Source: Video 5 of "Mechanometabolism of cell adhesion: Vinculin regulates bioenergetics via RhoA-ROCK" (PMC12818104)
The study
The authors remove the focal adhesion protein vinculin, which links the actin cytoskeleton to cell-matrix adhesions, from cultured human breast cancer cells (MDA-MB-231). They examine energy use, migration, cell shape and protrusions, comparing knockout with parental cells.

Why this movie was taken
To look closely at the cell edge and its protrusions in a living vinculin-knockout cell (made with CRISPR/Cas9). The cell stably expresses LifeAct, which labels filamentous actin (red), and is stained with 20 nM MemGlow, a membrane dye (green); overlap of the two looks yellow to orange. It is a single-panel confocal time lapse (Zeiss LSM800), one image every 5 s, 7 frames, with a printed clock running from 0 to 30 sec. Scale bar 10 µm. No drug treatment is mentioned for this movie. A matching movie of a parental cell exists separately and is not shown here. The green objects away from the cell are not identified by the paper.

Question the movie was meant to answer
How are the membrane and actin signals arranged relative to each other at the cell edge, and does the cell outline change over this time?

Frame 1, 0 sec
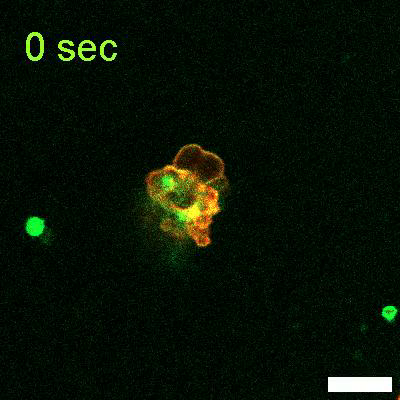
This vinculin-knockout breast cancer cell is in a rounded, blebbing-like state, only about 15 µm long, with rounded bulges instead of a flat, spread edge. At an animal cell's edge, the plasma membrane is tethered to a thin actomyosin cortex, and vinculin normally helps couple actin to integrin adhesions, so that contractile force is passed to the matrix. When the cortex contracts, cytoplasmic pressure can push membrane out where the cortex tears or its tethers fail. In other blebbing cells, a new bleb is first nearly free of actin, then rebuilds a cortex and retracts. The movie tests whether membrane and actin stay together here and whether the outline moves within seconds.

At one pole, a two-lobed bulge roughly 7 µm across has a thin rim carrying both MemGlow and LifeAct around a dim lumen, so this membrane already seems to be lined with F-actin. That favours a bleb with a cortex over a freshly detached one, though a still image cannot say whether it is growing, stable or retracting. Smaller, actin-rich knobs crowd the opposite side, perhaps older, retracting blebs. Bright MemGlow patches inside are probably internalised membrane. Without the parental cell, none of this can be assigned to vinculin loss.

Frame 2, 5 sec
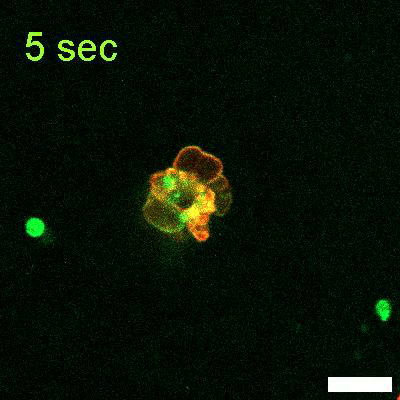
Two bulges have come clearly into view within 5 seconds, with the smooth, rounded rims expected of pressure-driven blebs rather than of protrusion by actin polymerisation. One, about 6 µm wide, fills the flank where blurred signal and a small, actin-lined bulge lay before; the other extends from a faint bump beside the two-lobed bulge. Both are outlined clearly by MemGlow and weakly by LifeAct, as expected if membrane has come off the cortex and cytoplasm has flowed in behind it. However, both sites already held roughly 70-80% of their present MemGlow as blur, and a haze beyond the same side of the cell is fading, so the bulges may have begun outside the optical section and partly moved into it. Their low LifeAct still marks them as young, because older rims in the same frame are actin-rich.

The two-lobed bulge has barely changed size, its edge drawing in by about 0.3 µm, but its rim now shows more LifeAct relative to MemGlow, suggesting that its cortex is thickening. The actin-rich knob at the opposite end has pulled in by about 0.8 µm, and an older actin-rimmed lobe next to the flank bleb, holding a bright MemGlow patch, draws in by about 0.5 µm. The blebs therefore appear to be at different stages, with actin content probably tracking their age.

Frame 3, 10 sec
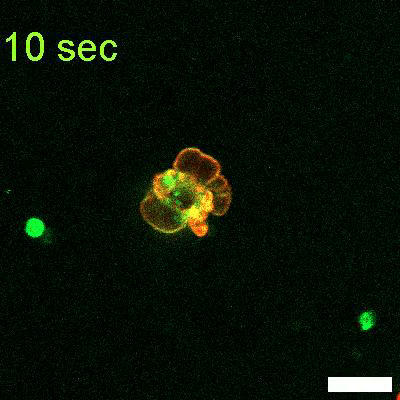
The newer blebs now seem to be building an actin cortex as the flank bleb nears its full size. The bleb beside the two-lobed bulge keeps its outline, but its rim has shifted from mostly MemGlow toward LifeAct, and so have the thin walls dividing its interior, which were drawn mainly by MemGlow at 5 seconds. Because these walls carry as much membrane dye as the outer rim, they are more likely folds between adjoining blebs than remnants of an old cortex. The large flank bleb still creeps outward by roughly 0.4 µm, and its rim also carries more LifeAct. Filament assembly under bare membrane would stiffen it and resist further inflation. Sharper focus alone should raise both markers, so the shift in their ratio favours real actin assembly.

The older, actin-rich structures are shortening: the terminal knob draws in by a further 0.8 µm or so and becomes more compact, the lobe holding the MemGlow patch contracts further beside the flank bleb, and the two-lobed bulge shrinks only slightly. This continued retraction supports the staged bleb cycle proposed earlier, probably driven by myosin II pulling on the rebuilt cortex, though myosin is not labelled here.

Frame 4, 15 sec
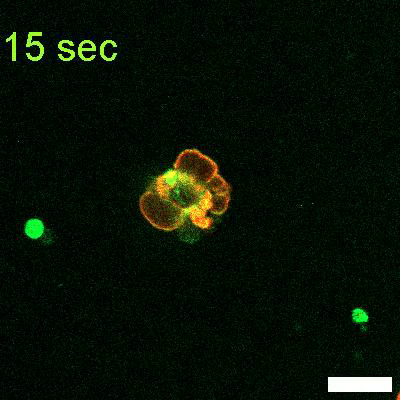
The flank bleb has stopped expanding and now carries a nearly continuous LifeAct-rich rim, about 10 seconds after it appeared. The membrane that looked poor in actin at 5 seconds has therefore acquired a cortex, and growth has ended as that cortex filled in. The bleb beside the two-lobed bulge follows the same course: its rim gains LifeAct, its edge draws in by about 0.2-0.3 µm, and a clearer partition makes it look like two adjoining blebs.

Retraction continues in the older structures. The terminal knob pulls in by roughly another 1 µm and bends into a dense hook, while the two-lobed bulge shrinks slightly and its lobes blend together.

Between the knob and the flank bleb, a faint MemGlow haze about 3-4 µm wide has appeared with little LifeAct. It may be a new bleb swelling just outside the optical section, probably fed by cytoplasm displaced as other blebs contract, but its blur leaves this open.

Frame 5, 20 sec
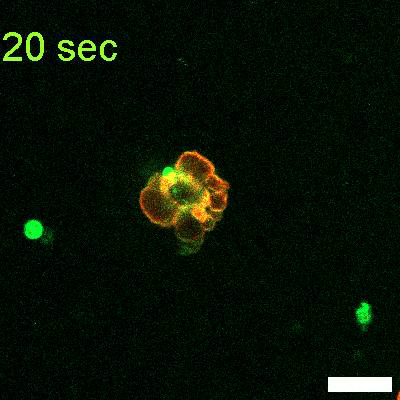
The cell is inflating new blebs while its older ones contract, so blebbing continues around the edge without a net spread. The haze between the knob and the flank bleb has become a lumen about 4.5 µm wide, which supports the earlier suspicion of a new bleb. Its rim already carries weak LifeAct, but a MemGlow cap with little actin extends beyond it, about 1.7 µm past the earlier front. Membrane may have torn away again from a half-built cortex, though a curved bleb crossing the optical section could look similar. A second, smaller bulge with a thin rim fills the notch at the opposite side of the flank bleb, where only haze lay at 15 seconds.

The flank bleb is starting to retract, but only locally: its margin beside the large new bleb draws in by about 0.5 µm, roughly 5 seconds after its rim filled with actin, while its far edge holds. The partitioned bleb shrinks into two actin-rimmed compartments, and the knob collapses toward the cell body as small, MemGlow-rimmed bulges appear beside it.

One bright MemGlow patch has shifted outward by about 1.7 µm and now sits at the surface as a round body, so it may be an attached particle rather than internalised membrane.

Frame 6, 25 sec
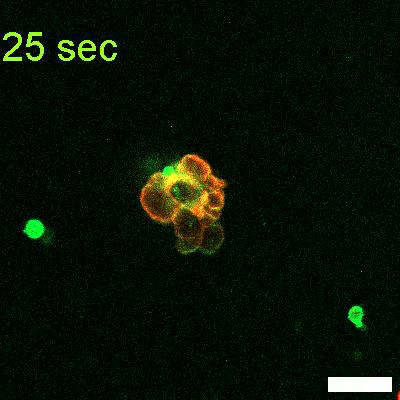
The cell has inflated another bleb where the actin-rich knob collapsed, so a contracted site can apparently bleb again within seconds. This bleb, about 3.6 µm wide and nearly 5 µm long, fills space that held only small MemGlow-rimmed bulges at 20 seconds. Its free rim is mostly MemGlow with weak LifeAct, the early state seen in the previous blebs. Cytoplasm squeezed from contracting neighbours probably feeds it, although some of it may have moved into focus.

The MemGlow cap on the adjacent bleb has stopped advancing and is now a distinct chamber. The line between it and the older lumen keeps its LifeAct while its MemGlow falls to about half that of the outer rim. That supports membrane tearing from a half-built cortex and leaving the old cortex behind, since a wall between two adjoining blebs should stay rich in membrane; overlapping blebs still remain possible.

Older blebs keep retracting: the tip of the two-lobed bulge and the flank margin beside the new blebs each draw in by about 0.5 µm, and one compartment of the partitioned bleb crumples into a dense, actin-rich tuft. At the notch beside the round MemGlow body, the small bulge seen at 20 seconds gains LifeAct and blends into the flank bleb's outline, and a MemGlow haze brightens just beyond it, perhaps another bleb outside the optical section.

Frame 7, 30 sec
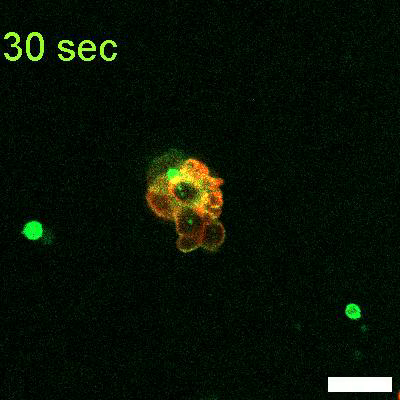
The cell inflates one more bleb while its oldest ones collapse, so at 30 seconds blebbing is still cycling without a net spread: its outline encloses about as much area as at the start. Between the flank and two-lobed bulges, beside the round MemGlow body, a faint haze has become a dome about 5-6 µm wide, with MemGlow and little LifeAct. Its blurred edge suggests it is partly outside the optical section, so some of it may have moved into focus.

The two-lobed bulge has lost its open lumen and crumpled into an actin-rich mass, its tip drawing in by about 0.6 µm. The flank bleb now retracts along its whole margin, including the far edge that had held until now, by about 0.7-1 µm, and its lumen shrinks by nearly half, consistent with continued cortical contraction.

The bleb that formed at the knob site holds its size while its rim gains LifeAct. The cap chamber is outlined by both markers, with a pinched boundary against the older lumen that is still richer in LifeAct than in MemGlow, as a cortex left behind would be. Both blebs are thus acquiring cortex within about 5-10 seconds, as the flank bleb did. Vinculin loss clearly permits this cycle, but some ordinary MDA-MB-231 cells also bleb spontaneously (PMC9016622), so it need not be the cause.

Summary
This vinculin-knockout cell stays rounded while its edge cycles through blebs at different stages. In the usual model, cortical contraction raises cytoplasmic pressure, membrane balloons where it detaches from the cortex, and ERM linkers, actin and then myosin II return and pull the bleb back (PMC9016622). The movie fits that sequence, although neither myosin nor pressure was measured. Blebs gain visible actin here within about 5-10 seconds.

At 0 sec, a two-lobed bleb already has an actin-bearing rim. By 5 sec, two blebs with clear MemGlow and weak LifeAct are in view, though blur at both sites suggests they had begun outside the optical section. The larger, on the flank, gains LifeAct and slows by 10 sec, stops growing by 15 sec, draws in along one margin at 20-25 sec, and loses nearly half its lumen by 30 sec. The two-lobed bleb shrinks throughout and has crumpled into an actin-rich mass by 30 sec. The terminal knob retracts, and a new bleb fills its place by 25 sec. Further blebs appear beside it at 15-20 sec, in the notch by the round MemGlow body at 20 sec, and as a dome there at 30 sec. The outlined area stays near 140-150 µm², so blebs turn over without a net spread.

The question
The movie answers this partly: clearly for the outline, less so for the signal arrangement. The outline changes at every 5-second step (compare 0, 10, 15, 25 and 30 sec). MemGlow and LifeAct largely overlap along established rims (two-lobed bleb at 0 sec, flank bleb at 15 sec), whereas new blebs are outlined mainly by MemGlow (5, 20 and 25 sec) and gain LifeAct later. The mismatch is thus local and temporary. A single optical section cannot exclude blebs moving into focus, and the resolution cannot show a membrane-cortex gap. The matching parental cell (Video 6) is spread, with actin bundles and thin protrusions, and shows no blebs over 30 seconds. One cell of each kind cannot show that vinculin loss is the cause, especially as some ordinary MDA-MB-231 cells bleb spontaneously (PMC9016622).

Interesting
1. A MemGlow-rich cap forms beyond a weakly actin-lined rim at 20 sec. At 25-30 sec the line between the chambers keeps its LifeAct while its MemGlow falls to about half that of the outer rim. Membrane may tear from a half-built cortex, leaving it behind; a wall between two blebs, as in the partitioned bleb, should stay rich in membrane. Moderately sure; overlapping blebs in one section could still mislead. Fast volumetric imaging with ezrin and myosin II reporters would distinguish these.

2. New blebs inflate while neighbours contract, including where the knob collapsed (15-25 sec). Contracting blebs may push cytoplasm into weakly supported sites; in zebrafish germ cells, blebs inflate at constant cell volume while other parts of the cell retract (PMC6391022). Low to moderate confidence, since volume was not measured here. Three-dimensional volume tracking, combined with local laser ablation of cortex or myosin inhibition, would test this coupling.

3. The cell blebs around much of its edge without a visible flat lamella, and a round MemGlow body sits at its surface by 20-30 sec. This could reflect poor adhesion, amoeboid-like behaviour or early apoptosis, and the body could be debris, a shed vesicle or expelled membrane. In the companion movies, many knockout cells are rounded with restless edges (Video 8), whereas Y-27632-treated ones are mostly elongated and quiet (Video 10), which favours ROCK-driven contractility over dying cells, though not for this cell in particular. Annexin V and a caspase reporter, longer tracking and vinculin-rescued cells would help.

